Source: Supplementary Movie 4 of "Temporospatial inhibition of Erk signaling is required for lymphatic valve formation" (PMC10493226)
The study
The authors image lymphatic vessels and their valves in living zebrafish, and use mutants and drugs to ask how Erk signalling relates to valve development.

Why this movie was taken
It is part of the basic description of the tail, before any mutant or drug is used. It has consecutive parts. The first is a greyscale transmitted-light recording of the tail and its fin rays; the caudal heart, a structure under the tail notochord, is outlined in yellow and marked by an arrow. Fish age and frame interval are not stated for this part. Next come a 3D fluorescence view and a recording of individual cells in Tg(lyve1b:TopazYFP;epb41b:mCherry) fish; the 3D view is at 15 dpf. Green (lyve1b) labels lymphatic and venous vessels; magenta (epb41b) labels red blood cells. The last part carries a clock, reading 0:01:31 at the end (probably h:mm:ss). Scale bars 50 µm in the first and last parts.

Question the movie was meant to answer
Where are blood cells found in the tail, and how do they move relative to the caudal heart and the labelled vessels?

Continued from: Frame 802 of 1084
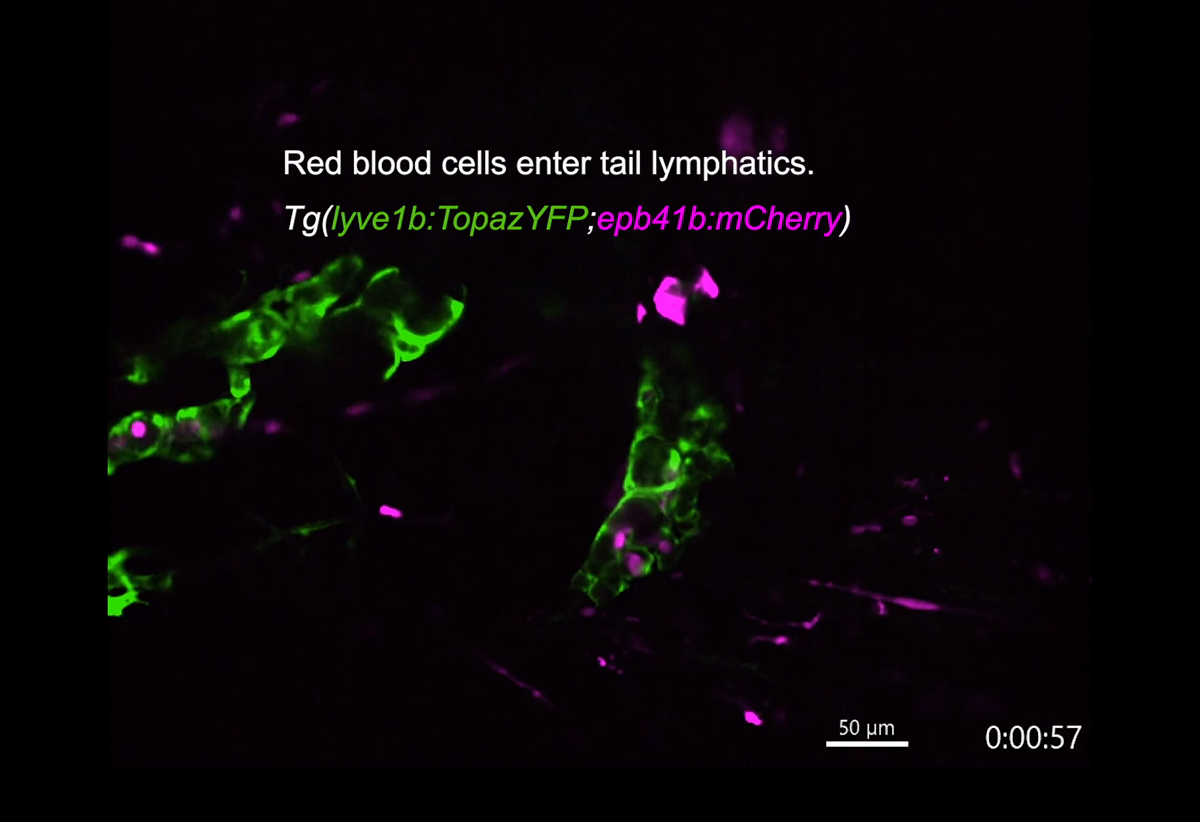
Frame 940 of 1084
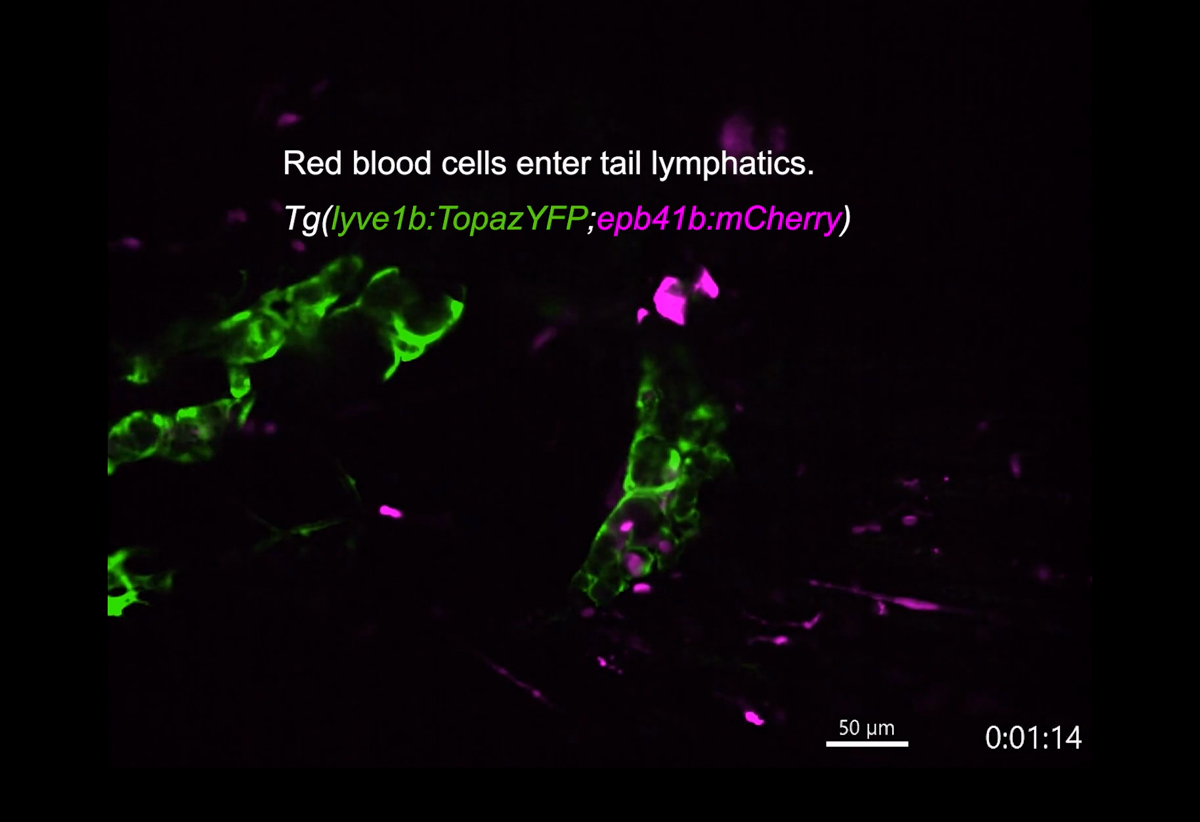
A second red cell takes the same route to the tail lymphatic, so the first entry looks less like a one-off leak and more like a repeatedly used path. The newly arrowed cell crosses the tissue between the lower fin rays at roughly 15 µm/s, slows to about 8 µm/s near the vessel, then creeps at about 1 µm/s along the lower margin where the first cell went in. It dims just before the margin, as the first did, so both probably dip through the same depth. It now lies crosswise against the lyve1b-positive wall, and passage inside is not yet shown. The two cells share a path but not a braking point: the first stalled some 30 µm outside and then passed the margin in about a second, whereas this one waits there for about five. That fits inflow varying in time better than one narrow point slowing every cell.

The first cell creeps only about 9 µm toward the partition without crossing it, so flow inside is weak, while pooled cells stay put.

Nearer the trunk, red cells come in bursts. One overlaps the lyve1b-positive bridge between the two vessels there, then the lower vessel is nearly empty; exchange between them is possible but unproven.

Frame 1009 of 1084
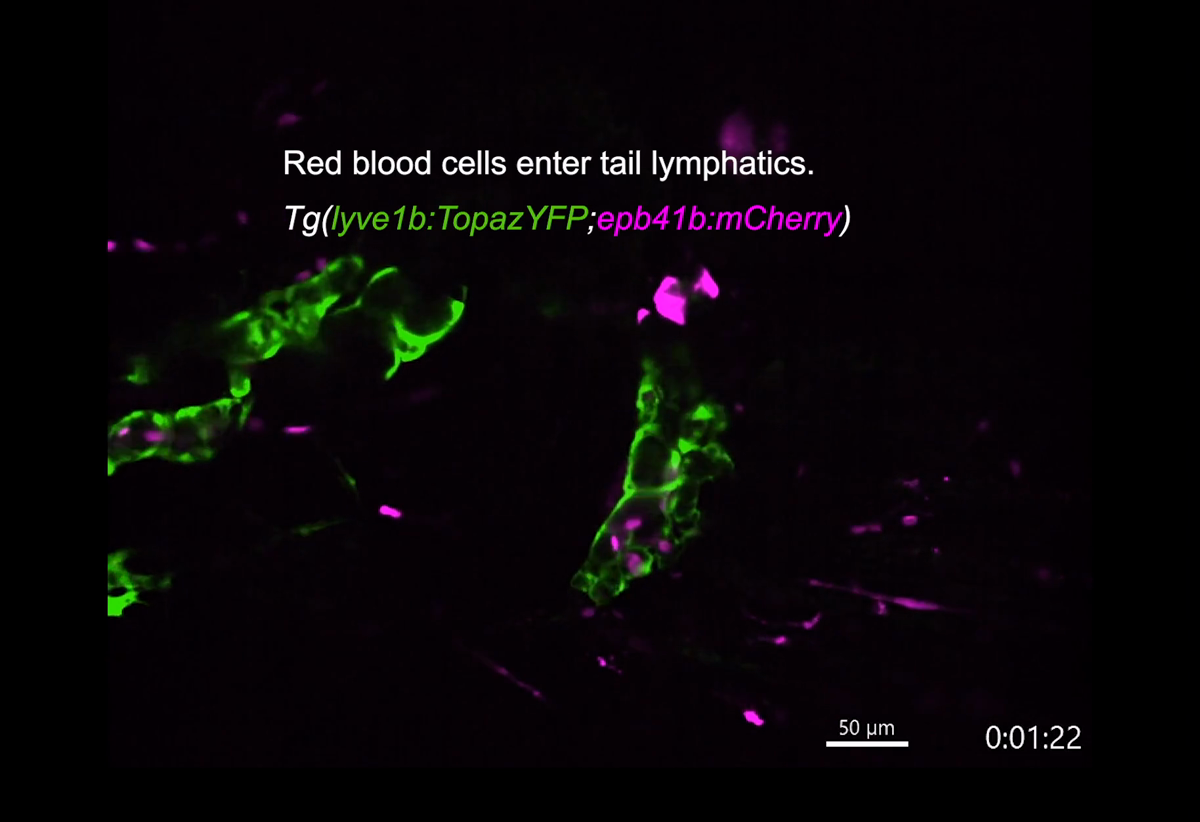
The second red cell completes entry into the tail lymphatic, so two cells have now gone in at the same place. It crosses the vessel's lower margin at about 12 µm/s after its wait there, turns upward and decelerates from roughly 5 to 3 µm/s inside the lyve1b-positive outline, swinging from crosswise to upright as the first cell did. Both cells quicken at this margin and slow beyond it, and both repeat the turn and rotation, which favours a fixed, narrow inlet opening into a wider lumen, although no gap is resolved. The first cell only drifts a few µm sideways just below the partition. Failure to cross fits either a closed leaflet or weak flow, so valve function remains untested.

Nearer the trunk, stretched red cells still pass along the unlabelled channel, but their direction cannot be read: they change place more between images than the spacing between neighbours. Late in the interval a bright cell near the vein mouth, if it is the same one each time, shifts away from the vein, so brief backflow is possible. The lyve1b-positive vessel there empties of bright cells and then shows some again as the section begins to change depth, so refilling is uncertain.

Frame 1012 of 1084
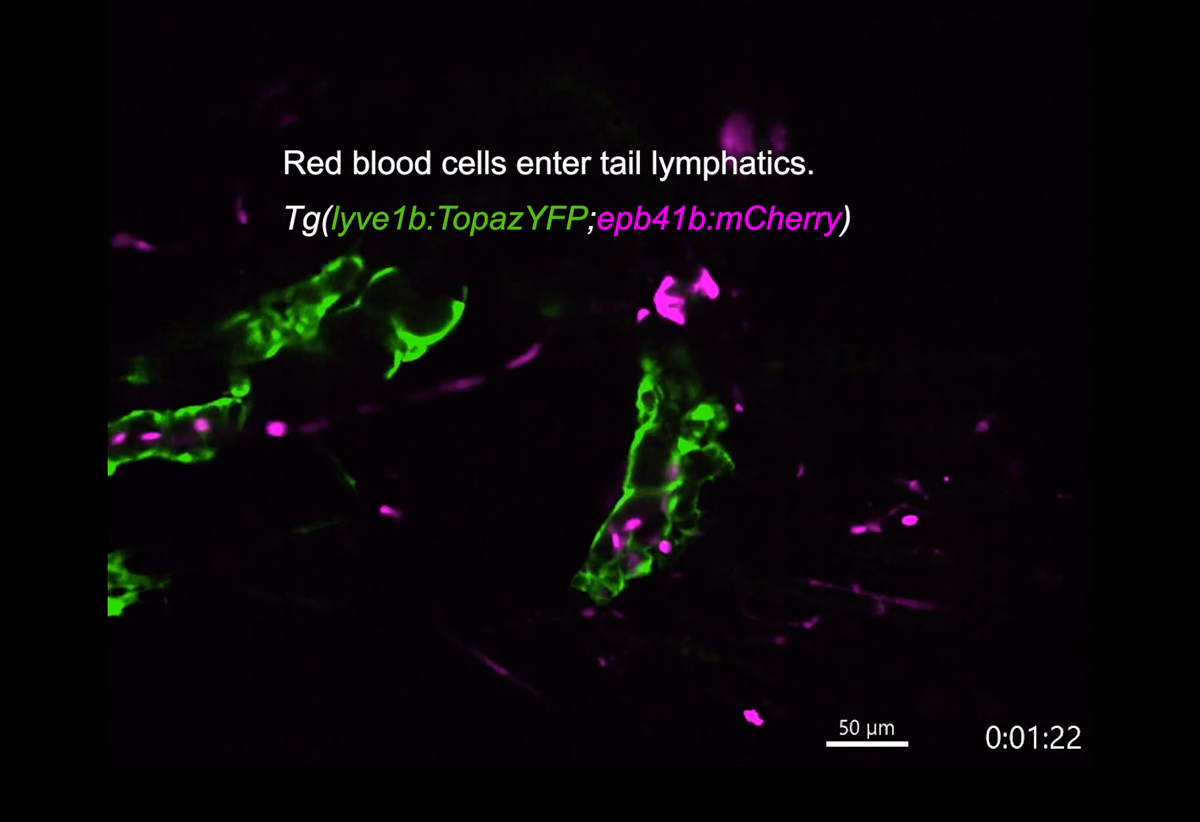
The section now lies at a different depth, so the red cells that appear in the unlabelled channel nearer the trunk are better explained by what is in view than by a sudden burst of flow. In less than a second, resting epb41b-positive bodies in the fin change together, some brightening and others fading, and the partition and walls of the tail lymphatic change appearance too; flow would not do this to fixed structures. Stretched cells now line the channel in single file over about 150 µm, and the lyve1b-positive vessel it leads toward holds three sharper cells, consistent with a narrow blood vessel joining a wider vein. Cells squeezed lengthwise in a narrow tube, or blurred by moving fast during the scan, would look like this. A single step cannot give direction, and whether traffic follows the heartbeat is unknown.

The two cells that entered the tail lymphatic move no more than a couple of µm and stay below the partition, and the pooled group at the upper end stays put. A round red cell near the opposite wall becomes sharp at its old position, so it has come into focus rather than arrived.

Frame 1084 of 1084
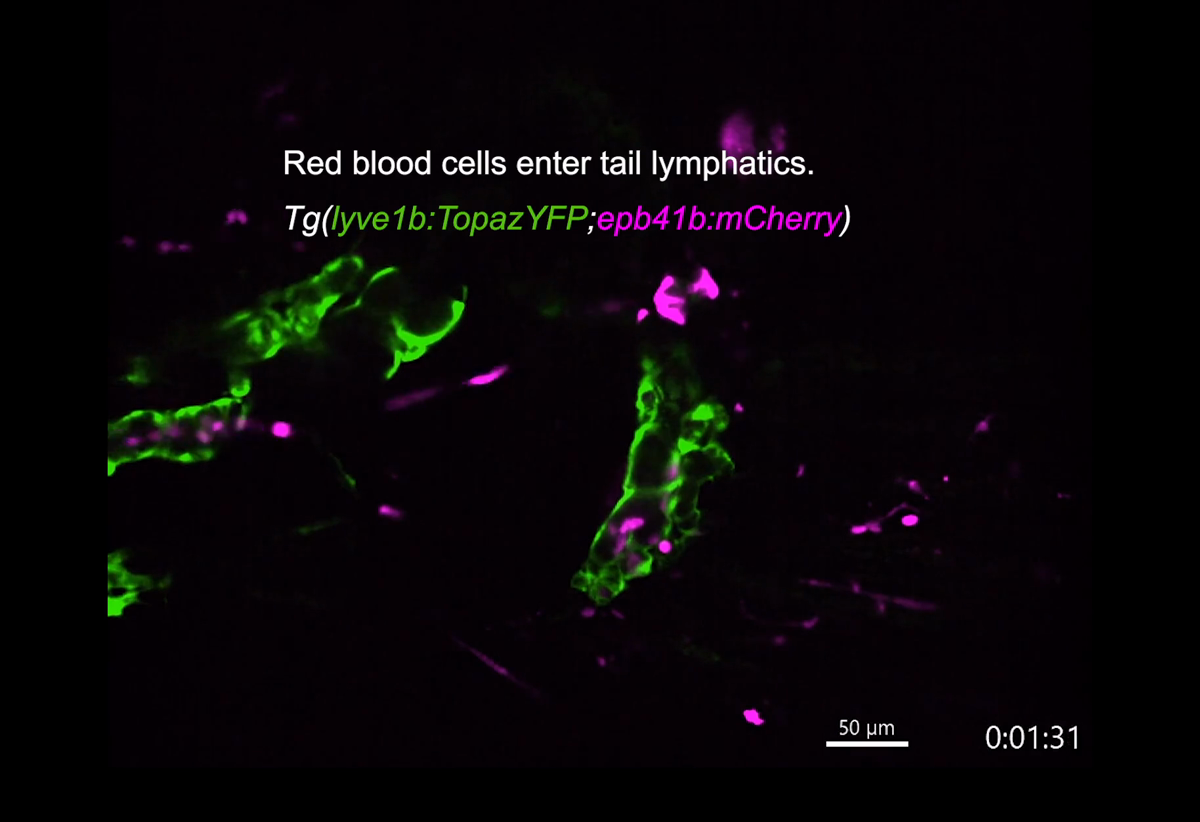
Red cells keep streaming through the unlabelled channel nearer the trunk, while those in the tail lymphatic almost stall. Over these 9 seconds the vessel walls hold still and the depth is steady, so the cells that rearrange at every image are real traffic. Cell load is higher throughout than before the section changed depth, which reflects a better view of the channel and need not mean stronger flow. The channel fills and partly clears several times while the lower lyve1b-positive vessel stays populated. Cells cannot be matched from image to image, so direction is not shown; drainage from capillary to vein is the likely reading from the anatomy. Cells repeatedly look round at the vessel mouth, probably relaxing as the tube widens or turning end-on. Some reach the base of the bridge, but no red cell is seen in the lumen of the upper lyve1b-positive vessel, so exchange stays unproven.

In the tail lymphatic, the second entered cell closes up against the first just below the partition, both moving only a few µm, and the pooled group stays put. Bunching there fits a barrier or stagnant flow. The timed recording thus supports entry at a shared site, but not onward drainage, valve action or caudal-heart pumping as its cause.

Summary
A slow drainage route, from fin base through tail lymphatics to the caudal heart, lies beside faster blood flow, and red cells cross from the fin into it. In the undated transmitted-light part (to about frame 280), probable blood cells move from a vessel along the ray bases through a neck into the outlined caudal heart and trunkward along it. Net advance is some 20-40 µm in most of the path, in bouts with pauses and one brief reversal (frames 131-156). The 15 dpf 3D view (frame 286) shows the lyve1b-positive caudal heart joined by a neck to tail lymphatics, with red cells clustered in the lymphatics and at the chamber. In the timed recording, one red cell travels through fin tissue at about 6 µm/s (0:06-0:23), nearly stalls about 30 µm outside the lymphatic (0:31-0:33), crosses its lower margin and is inside by 0:40. A second reaches the same margin by about 1:09, waits there and is inside by about 1:17. Both then slow and end together below an internal partition to 1:31. Red cells also stream along an unlabelled channel, probably a blood vessel, that meets a lyve1b-positive vessel, probably the caudal vein. A refocus near 1:22 makes this traffic look suddenly heavier. Passive carriage by fluid explains the cell paths best; its driving force is unseen.

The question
The movie answers this largely, with gaps. Probable blood cells fill the caudal heart (frames 1-280), and labelled red cells lie in the tail lymphatics, in small unlabelled vessels, in the probable vein and at the caudal heart (frame 286). Net movement through the caudal heart is from the fin end toward the trunk end (frames 1-280), which agrees with the caption's fin-to-vein route. Two red cells entering the lymphatic at one place are well supported (frames 526-664 and 845-1009), although no opening is resolved and both briefly leave the focal plane beforehand. No wall beat is visible, no cell is seen leaving the chamber into the vein, and no labelled cell is followed through the neck. Direction in the unlabelled channel is not resolved, because cells move too far between images.

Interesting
Flow into the caudal heart stops, starts and briefly reverses across the hub, neck and chamber together, yet its wall shows no displacement. Either contractions are too small to see or the bouts come from outside, such as muscle or arterial pulses; I am unsure. Fast imaging with a known frame rate, recording the main heart and chamber wall together, would separate them.

Two cells share a path, turn and rotation, and quicken as they cross the lymphatic's lower margin, but they stall at different points before it. This suggests a fixed narrow inlet, perhaps a capillary-lymphatic connection, fed by intermittent flow. I am fairly confident of the shared route, less of its structure. A pan-endothelial reporter and intravascular dextran would show whether it is a vessel or tissue cleft.

Entered cells bunch below a lyve1b-positive partition. This could be a closed leaflet or simply weak flow. A companion movie of this study shows dextran injected into the tail lymphatics in both caudal heart and caudal vein, so the wider route is open; following beads across this partition while imaging a valve marker would test whether it gates the lower vessel.

